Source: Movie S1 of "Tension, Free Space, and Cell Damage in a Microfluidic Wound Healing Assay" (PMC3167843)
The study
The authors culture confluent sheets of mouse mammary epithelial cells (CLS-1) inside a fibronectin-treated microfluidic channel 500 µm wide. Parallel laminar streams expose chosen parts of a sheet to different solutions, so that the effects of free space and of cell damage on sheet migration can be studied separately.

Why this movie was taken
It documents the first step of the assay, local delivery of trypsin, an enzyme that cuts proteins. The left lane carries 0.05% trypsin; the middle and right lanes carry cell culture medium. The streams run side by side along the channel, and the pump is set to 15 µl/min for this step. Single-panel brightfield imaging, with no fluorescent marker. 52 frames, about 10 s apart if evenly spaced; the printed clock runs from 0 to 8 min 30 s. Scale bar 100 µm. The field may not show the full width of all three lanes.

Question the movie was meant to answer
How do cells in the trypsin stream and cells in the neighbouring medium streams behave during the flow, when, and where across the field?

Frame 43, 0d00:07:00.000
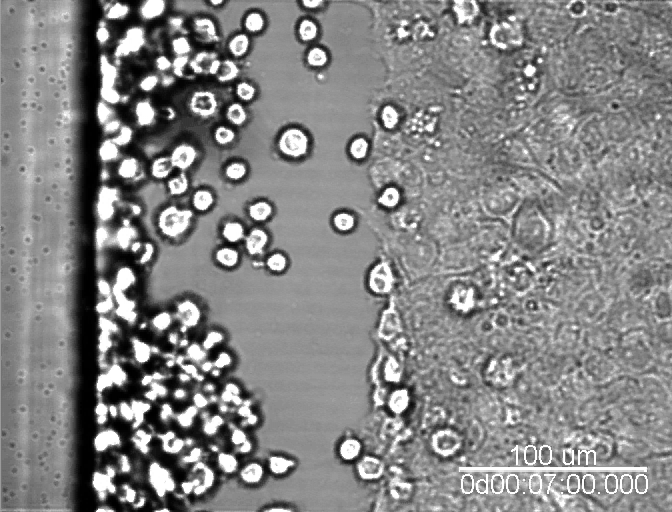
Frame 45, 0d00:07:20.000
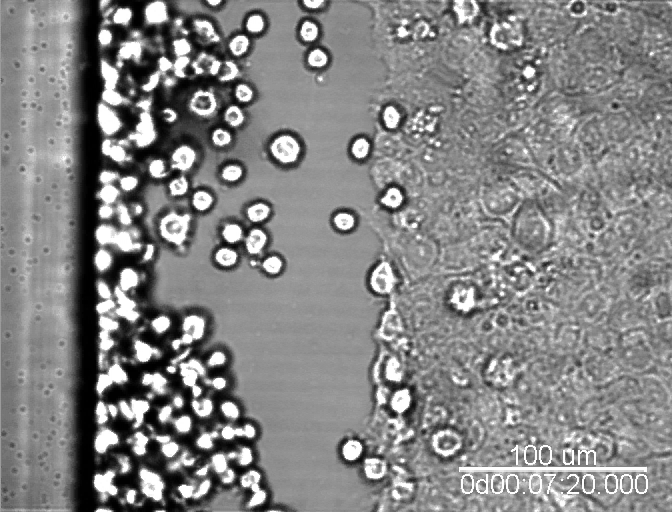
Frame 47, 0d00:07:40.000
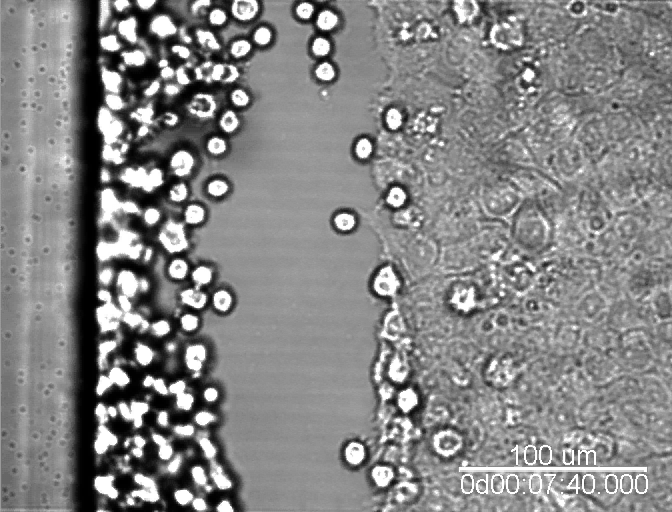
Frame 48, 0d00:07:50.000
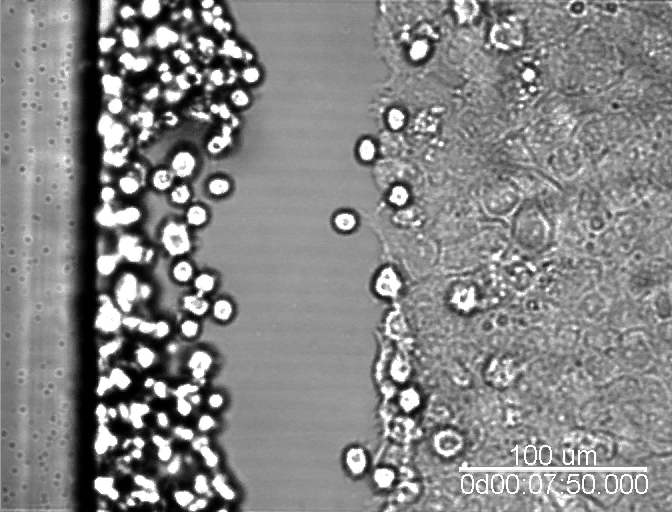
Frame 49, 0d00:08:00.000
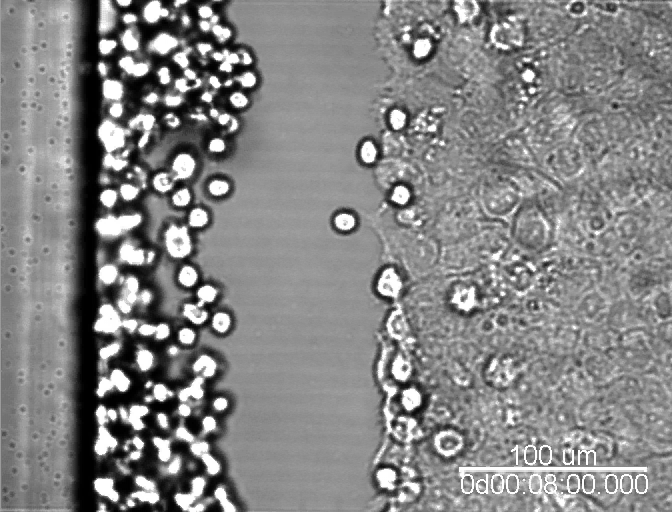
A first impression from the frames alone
Visibly separate round cells move and leave as if joined by an unseen net. The lower clump swings as a flap at 6:50-7:00. A mid-lane group with visible floor between its cells moves about 30 µm by 7:40 and stays close together, and everything left near the wall goes within one interval by 8:10. Independent cells should fail at scattered times, as they did when rounding. Cells may be linked by strands too thin for brightfield, such as DNA from damaged cells (known to make trypsinised cells sticky), peeled fibronectin or membrane tethers, so that adhesion loss becomes an avalanche. Collision between neighbours or a flow surge is the main alternative.

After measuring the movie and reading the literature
Loosened cells move and leave in clumps
In one movie, cells loosened by trypsin moved mostly when crowded against neighbours, and the last of them cleared in the same 10 seconds as a visible shift of the fluid streams, so an unseen net is untested and not needed.

What joins these cells was not tested: the movie has no label, no DNase arm and no pressure record, and it is one movie with one final clearance. What can be tested is whether cells with real gaps move together. Mostly they do not.

Trypsin rounds the cells in the left lane. Between frames 41 and 43 the lower clump swings downstream and wall-ward and folds. At 46-47 a mid-lane group moves about 23-27 µm, stops against the lower mass, then slides in step by 8-12 px per frame. At 49-50 the lane's occupied area falls from 57% to 2%. The motion is real; the deeper sheet and wall stay still.

The cells are not clearly separate. Group spacing is 12-17 µm, about one cell diameter, and the one clear gap holds a visible tail. Over frames 41-49, 49 of 137 matched detections with a neighbour within 18 µm moved, against 4 of 38 isolated ones. These are repeated detections, and crowded cells also sit nearer the wall, so this supports contact but does not prove it. One isolated cell 22-25 µm from its neighbours stayed put while the nearby group slid, which a net spanning gaps would not predict. Release was also not all at once: mid-lane coverage had already dropped stepwise from 62% to 24%.

Flow is the main confounder. A full-height dark line, which I read as the stream boundary, appears in frame 50 at 334-337 px and returns to 360-367 px within 20 s. Its contrast is 1.4-5.5 in frames 50-52 and at most 0.4 in the 14 frames before. Edge retraction tripled from 46 to 50. Cause and result cannot be separated.

Against a pure contact account, a distant string of cells moved in the same interval as the group, which suggests a lane-wide change. Against a uniform surge, one isolated round cell never moved, although it may have met less trypsin.

The paper does not describe this sequence. Fig. 1C skips it; Figs 2, 3, S1 and S3 do not show release. Yet the Movie S10 legend already says cells may leave in large groups and alter flow, and DNA-mediated clumping after protease is known. Movie S2 ends before release.

I conclude that crowded, touching clumps with a flow disturbance are sufficient. What is left as new is a description and its timing, in one movie.

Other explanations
These overlap with the best explanation and with each other.
1. Flow or operator event as the primary cause of the final clearance, about 40%. For: boundary jump; edge retraction tripled at 46-50; distant cells moved together at 46-47; Methods add media to reservoirs 2 and 3 to restrict trypsin and warn of unstable flow. Against: boundary relaxes in 20 s; one isolated cell never moves; no pressure record.
2. Upstream clump sweeps the lane, about 25%. For: paper allows group cleavage upstream; pile-ups come from the top at 47-48. Against: sweep not seen at 10 s sampling.
3. Unseen net as the main link, about 8%. For: in-step sliding, protease-induced DNA clumping is known. Against: cell with a real gap at (217,188) did not follow the group; isolated cells rarely moved (4 of 38); no strand resolved, a weak test because halos fill gaps.
4. Independent loss of adhesion at a shared digestion threshold, about 8%. Against: swing, re-lodging and in-step sliding.
5. Splice, drift or focus artefact, under 2%.

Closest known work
Nearest: PMC3167843 (source, opened in passages) already states cleavage in large groups with altered flow, for Movie S10. Left as new: only the description and timing in Movie S1 (crowded cells move, stepwise loss, clearance with boundary jump).
PMC1971483 (opened in passages): chymotrypsin or elastase aggregates rat ascites tumour cells; DNase I redisperses them. Differs: stirred suspension, no sheet or flow.
PMC4888249 (opened in passages): DNA strands entangle dissociated brain-tumour cells. Differs: tissue dissociation.
PMC10557764 (opened in passages): trypsin plus shear, restricted to cells at least one diameter from neighbours to avoid intercellular mechanics. Same concern; group release not measured.
PMC6934480, PMC11356282 (opened in passages): trypsin-flow wound chips; no clump analysis in the passages read.
PMC10165398 (search abstract only): retraction fibres in detachment rounding.

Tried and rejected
Stage drift, focus jump, splice: rejected. Strand search by contrast stretch and clean-floor subtraction: none beyond visible tails, but thin DNA could be missed. Identities across 46-47: abandoned, F and G converged, C and E fell below threshold. Earlier boundary minima at 359 px or more: contaminated by edge-cell halos; the three-band test finds no line in frames 36-49 up to x about 359, but cannot see one hidden under the sheet edge. Flap-tip track score 0.60: described only. No significance test on crowding, because detections repeat.

